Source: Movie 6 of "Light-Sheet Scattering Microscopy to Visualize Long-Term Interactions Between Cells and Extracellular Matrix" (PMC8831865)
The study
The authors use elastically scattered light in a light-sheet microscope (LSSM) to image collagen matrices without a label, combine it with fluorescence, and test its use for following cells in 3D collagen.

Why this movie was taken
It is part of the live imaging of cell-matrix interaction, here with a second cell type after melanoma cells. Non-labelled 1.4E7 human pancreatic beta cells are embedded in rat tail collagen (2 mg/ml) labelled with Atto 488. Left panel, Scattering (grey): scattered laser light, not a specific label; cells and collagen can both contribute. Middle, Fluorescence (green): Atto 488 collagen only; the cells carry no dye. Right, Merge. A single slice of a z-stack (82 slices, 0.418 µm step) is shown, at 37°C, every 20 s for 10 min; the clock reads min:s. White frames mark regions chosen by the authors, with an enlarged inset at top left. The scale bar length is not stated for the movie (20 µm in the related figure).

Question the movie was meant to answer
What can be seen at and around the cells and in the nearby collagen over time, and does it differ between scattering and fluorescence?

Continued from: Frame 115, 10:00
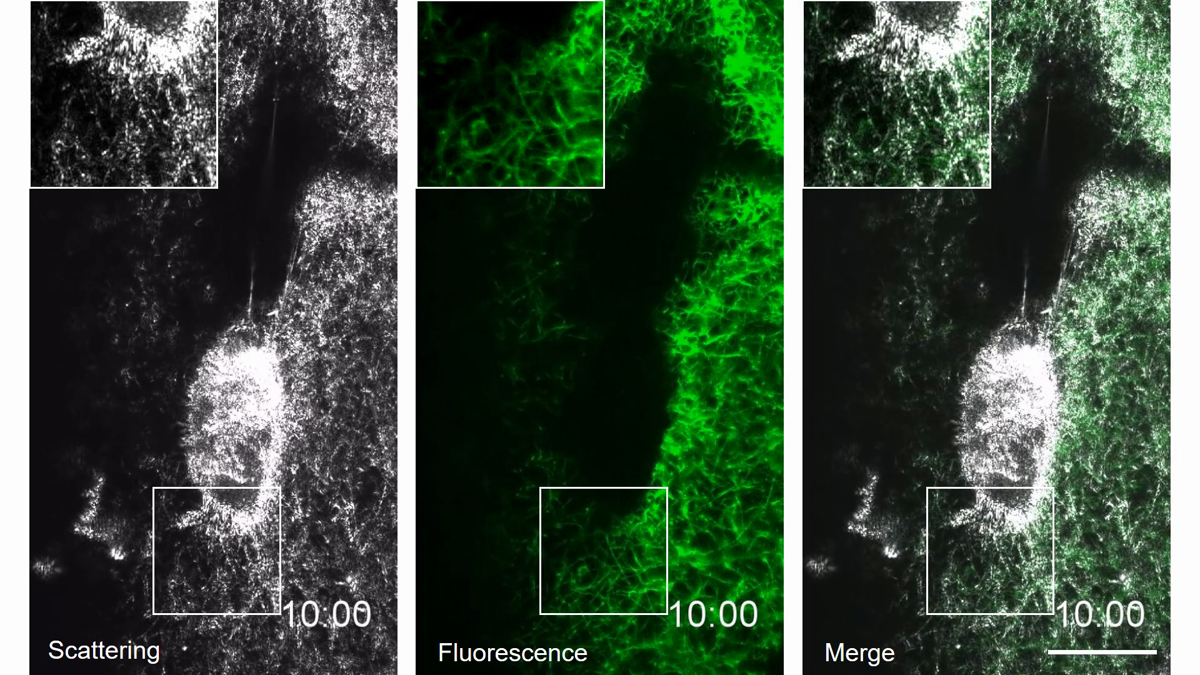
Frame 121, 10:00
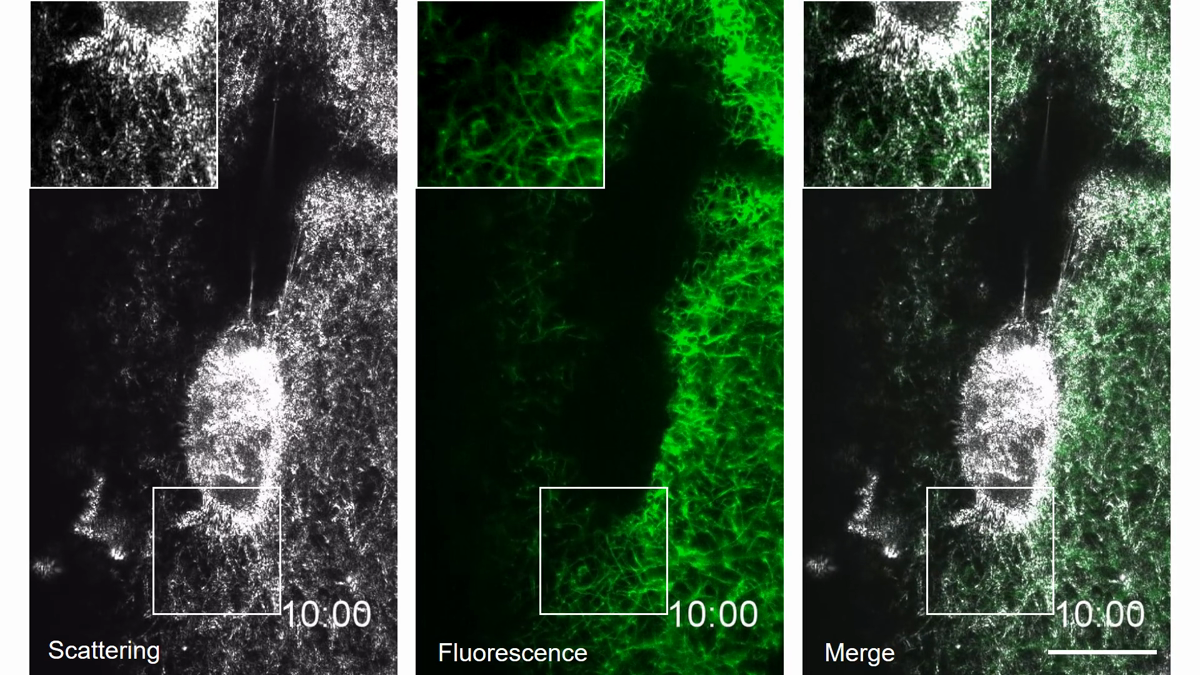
The beta cell and its collagen show no change here, and none is expected: the clock still reads 10:00, so this is the same time point held on screen, not another interval of stable behaviour. The central strand, the short rod at the shoulder bundle's root, the spiky fringe and the Atto 488 fibrils all match the previous frame, which adds no evidence that the rod persists or that the tethers hold for longer.

The reading at ten minutes therefore stands. The cell creeps toward its tethers, its rear withdraws behind an anchored fringe, and its unlabelled surface appears to remodel, probably through actin-driven folds and short protrusions. Local plane changes remain a rival explanation for many of the brief surface changes, but not easily for the steady shift of the whole body. The labelled fibrils nearest the cell are displaced by about half a micrometre, and the displacement fades with distance, as a local pull would predict. The movie measures displacement and not force, and a steady pull set up before filming would add to it unseen.

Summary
The beta cell is held between collagen on one flank and below, and thin straight strands that cross a collagen-poor gap from its upper pole. These strands lack Atto 488 signal above background, so they are probably cell processes; one group reaches a collagen mass. Over ten minutes the cell body creeps about 3 µm (if the bar is 20 µm), roughly 7% of its length, toward the strand-bearing pole and the collagen flank, while distant collagen and debris stay in place. The lower end withdraws from the collagen below; the tips of its spiky rim hardly move, so by 06:00 a broad fringe spans the space, probably retraction fibres. The upper pole reshapes meanwhile: a smooth dome (02:00), a taper into a strand base (03:20), a granular pole (04:40), a clear cap (07:20) and a rod-lined slope that comes and mostly goes (08:40–09:00). Short rods appear near the shoulder bundle at 05:20 and 09:40–10:00. The nearest labelled collagen deforms slightly: flank fibrils are carried about 0.5 µm with the cell, mostly by 05:00, the tethered mass moves slightly more toward the cell, and the mesh below shifts sideways and slightly away around 04:20–05:20.

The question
Largely answered. Scattering shows the cell body, its grainy interior, the strands and the spiky surface, together with collagen, whereas Atto 488 shows only the network and a void where the cell lies (all frames). Cell movement, rear withdrawal and surface changes are read in scattering (03:20, 06:00, 09:00, 10:00). Collagen displacement near the cell is followed best in Atto 488, because the scattering pattern there loses its likeness from frame to frame. It is small, builds up gradually and fades within a few micrometres along the flank, which fits a local pull by the cell. One slice cannot fully separate this from local out-of-plane motion, and no force was measured. Scattering alone also cannot tell a cell process from unlabelled collagen.

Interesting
1. The cell moves toward its straight strands, and the collagen mass at the end of one group moves toward the cell. The strands could be load-bearing tethers that pull the body forward. Fairly sure of the convergence, unsure that the strands cause it. Test: membrane and actin dyes, then laser cutting to look for recoil, with and without myosin inhibition.

2. The collagen behaves differently at the two ends: flank fibrils follow the cell, whereas those below shift away as the rear withdraws. This resembles the rear relaxation seen with migrating bladder cancer cells (PMC9098560). Moderate confidence, because the shift below is small and partly shared with the far side. Test: track fibrils in the full z-stacks, with fiducial beads.

3. The spiky fringe lies between a receding, weakly scattering compartment and the collagen. Moderately sure that it is a set of retraction fibres, unsure whether the compartment is the nucleus or an organelle-poor lobe. Test: nuclear, membrane and integrin labels, to see whether the spike tips hold adhesions.

